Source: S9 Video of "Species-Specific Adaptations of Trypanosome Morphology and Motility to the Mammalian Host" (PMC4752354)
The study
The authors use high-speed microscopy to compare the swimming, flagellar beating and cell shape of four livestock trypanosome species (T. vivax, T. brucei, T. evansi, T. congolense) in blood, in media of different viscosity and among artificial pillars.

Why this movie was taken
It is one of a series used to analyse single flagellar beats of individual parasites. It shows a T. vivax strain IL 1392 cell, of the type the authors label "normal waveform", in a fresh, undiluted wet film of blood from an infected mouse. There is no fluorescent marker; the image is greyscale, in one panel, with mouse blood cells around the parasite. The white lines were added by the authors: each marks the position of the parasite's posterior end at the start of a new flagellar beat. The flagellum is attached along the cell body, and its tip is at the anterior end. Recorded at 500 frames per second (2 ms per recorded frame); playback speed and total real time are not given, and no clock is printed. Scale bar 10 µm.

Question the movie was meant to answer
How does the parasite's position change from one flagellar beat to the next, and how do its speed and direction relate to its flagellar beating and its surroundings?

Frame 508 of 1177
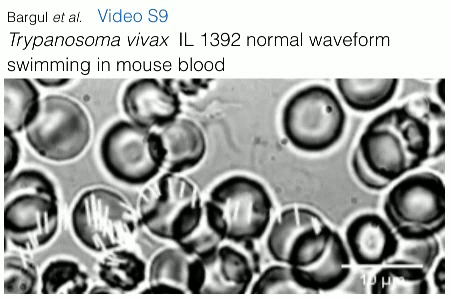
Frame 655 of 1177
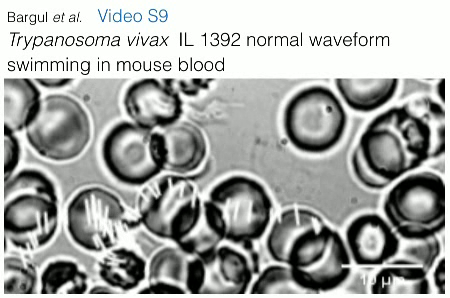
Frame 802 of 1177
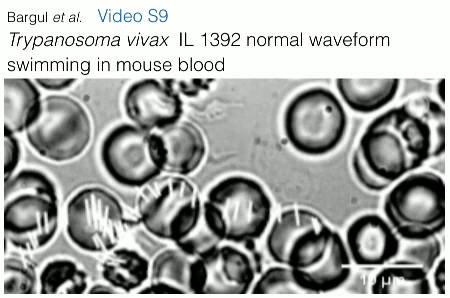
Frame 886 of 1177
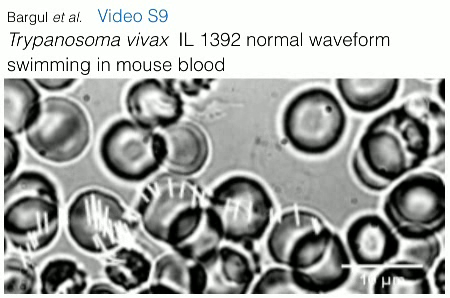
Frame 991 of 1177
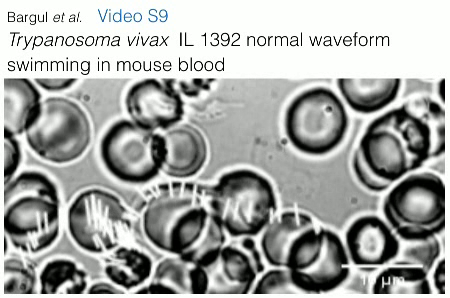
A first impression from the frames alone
A 'normal waveform' cell halts its beat, deforms slowly, then turns and restarts. The frames show regular tip-to-base waves (about every 20 frames) ending near 525. A loop is held (538-605), a hairpin forms (673), and an S, U and open V unfold slowly (706-802). The front then swings toward the right-hand cell (807-874), and a regular beat returns on the new heading from about 865. The halt lasts roughly 15 or more earlier beat periods. In T. brucei, a halt with a few reverse beats is known to reorient the cell. Here the bends are much slower than a beat and mostly drift from rear to front, so this may be a slow, non-oscillating state rather than ordinary beat reversal. That reading is inference.

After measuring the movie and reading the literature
Parasite's brief wave reversal before turning, already reported
In one film of one T. vivax parasite, the fast tip-first waves stop for about 0.7 seconds, slow bends move from rear to front, and the cell then swims off on a new heading, an episode the authors already describe and plot as incomplete reversed beats.

What could not be shown comes first. There is one pause and one turn in one cell, so whether pauses precede turns more often than chance is untested. Reversed beats could not be counted independently, curvature was not traced, and the posterior end was not tracked.

The description itself is right. The exposed flagellum beats every 19-20 frames, about 26 Hz, with the distal part leading, in agreement with the authors' 27 Hz. Near frame 525 this beat stops. A loop is held, then a hairpin, S, U and V follow, and a fast beat returns on the heading towards the right-hand cell from about 862-885, some 0.7 s later. Drift is small, no frames are frozen or spliced, and the film length equals the 2360 ms in Fig 6B, so playback did not change.

The interpretation holds only in part. Kymograph slopes along the body point rear to front in 16 of 16 track-windows at 525-860, opposite to 3 of 4 tracks at 60-160. The tracks overlap one body axis, and a lag-based test gave only 13 of 24 in the same direction, so direction rests on slopes and on the authors' scoring. Reshaping includes quick steps, with mid-body fast power peaking near 690. This fits incomplete reversed beats separated by quiet gaps; a separate slow state is not needed, though not excluded by tracing.

The source paper gives this account of this very cell: reversal at beat 22, around 800 ms of tumbling, seven base-to-tip beats, mostly incomplete, gaps at 0 Hz, restart at the former frequency and a turn of about 30 degrees, plotted in Fig 6B. Reversal that turns the cell is also known in T. brucei.

One detail was not found in the source passages. At 430-525 body bends drift forward while the tip still beats fast, which resembles the switching sequence in Leishmania. But similar drift occurs earlier, during forward swimming, and absolute fast-band amplitude in the posterior body does not fall, so a fixed bend carried forward remains a good explanation.

Of five other movies, S11 shows a held loop by eye, S10 no long halt in the stretch viewed, S2 is too coarse, and S8 and S16 were only sampled. The trigger, and whether the pause causes the turn, are untested. The event is real but already reported.

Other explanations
1) A distinct slow, non-oscillating state (first reader): 0.1. For: held shapes and irregular bends; I could not count complete beats. Against: successive base-to-tip bands and fast steps, and the authors' mixture of reversed beats and 0 Hz gaps, which already covers the quiet parts.
2) Mechanical hindrance by red cells as a trigger (can coexist with reversal): about 0.1, untested. For: the body runs over or under several red cells that move with it. Against: tip beating continued among the same cells until about 525.
3) Fast waves continuing out of focus: 0.02. Against: the visible flagellum holds its loop and U.
4) Playback or splice artefact: below 0.01.

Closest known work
Nearest: PMC4752354 (source, opened): same cell, same episode, same explanation; nothing of the main finding is left as new.
PMC3499580 (T. brucei, opened in passages): a halt and a few reverse beats turn the cell; reversed beats are slower (13.1 against 18.3 Hz) and hook-like; opposite waves superimpose. Differs in species.
PMC7595685 (Leishmania, opened in passages): switching starts with a stalled wave that reverses and moves gradually to the tip, while fast tip waves continue but fail to pass it; about 5 Hz against 20-25 Hz. Nearest to the hand-over detail; left as new would be only a possible T. vivax case.
PMC9536576 and PMC5110981: seen in searches, not opened.

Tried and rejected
Lagged cross-correlation between body positions: 13 of 24 positive, uninformative, probably because of red-cell edges and white lines. Frame-difference energy in the flagellum box: does not separate states cleanly because the flagellum leaves the box. Absolute fast-band amplitude in the posterior body: does not show loss of fast waves. Independent count of seven reversed beats: not achieved. Not run: curvature tracing, posterior-end tracking, kymographs of other movies.

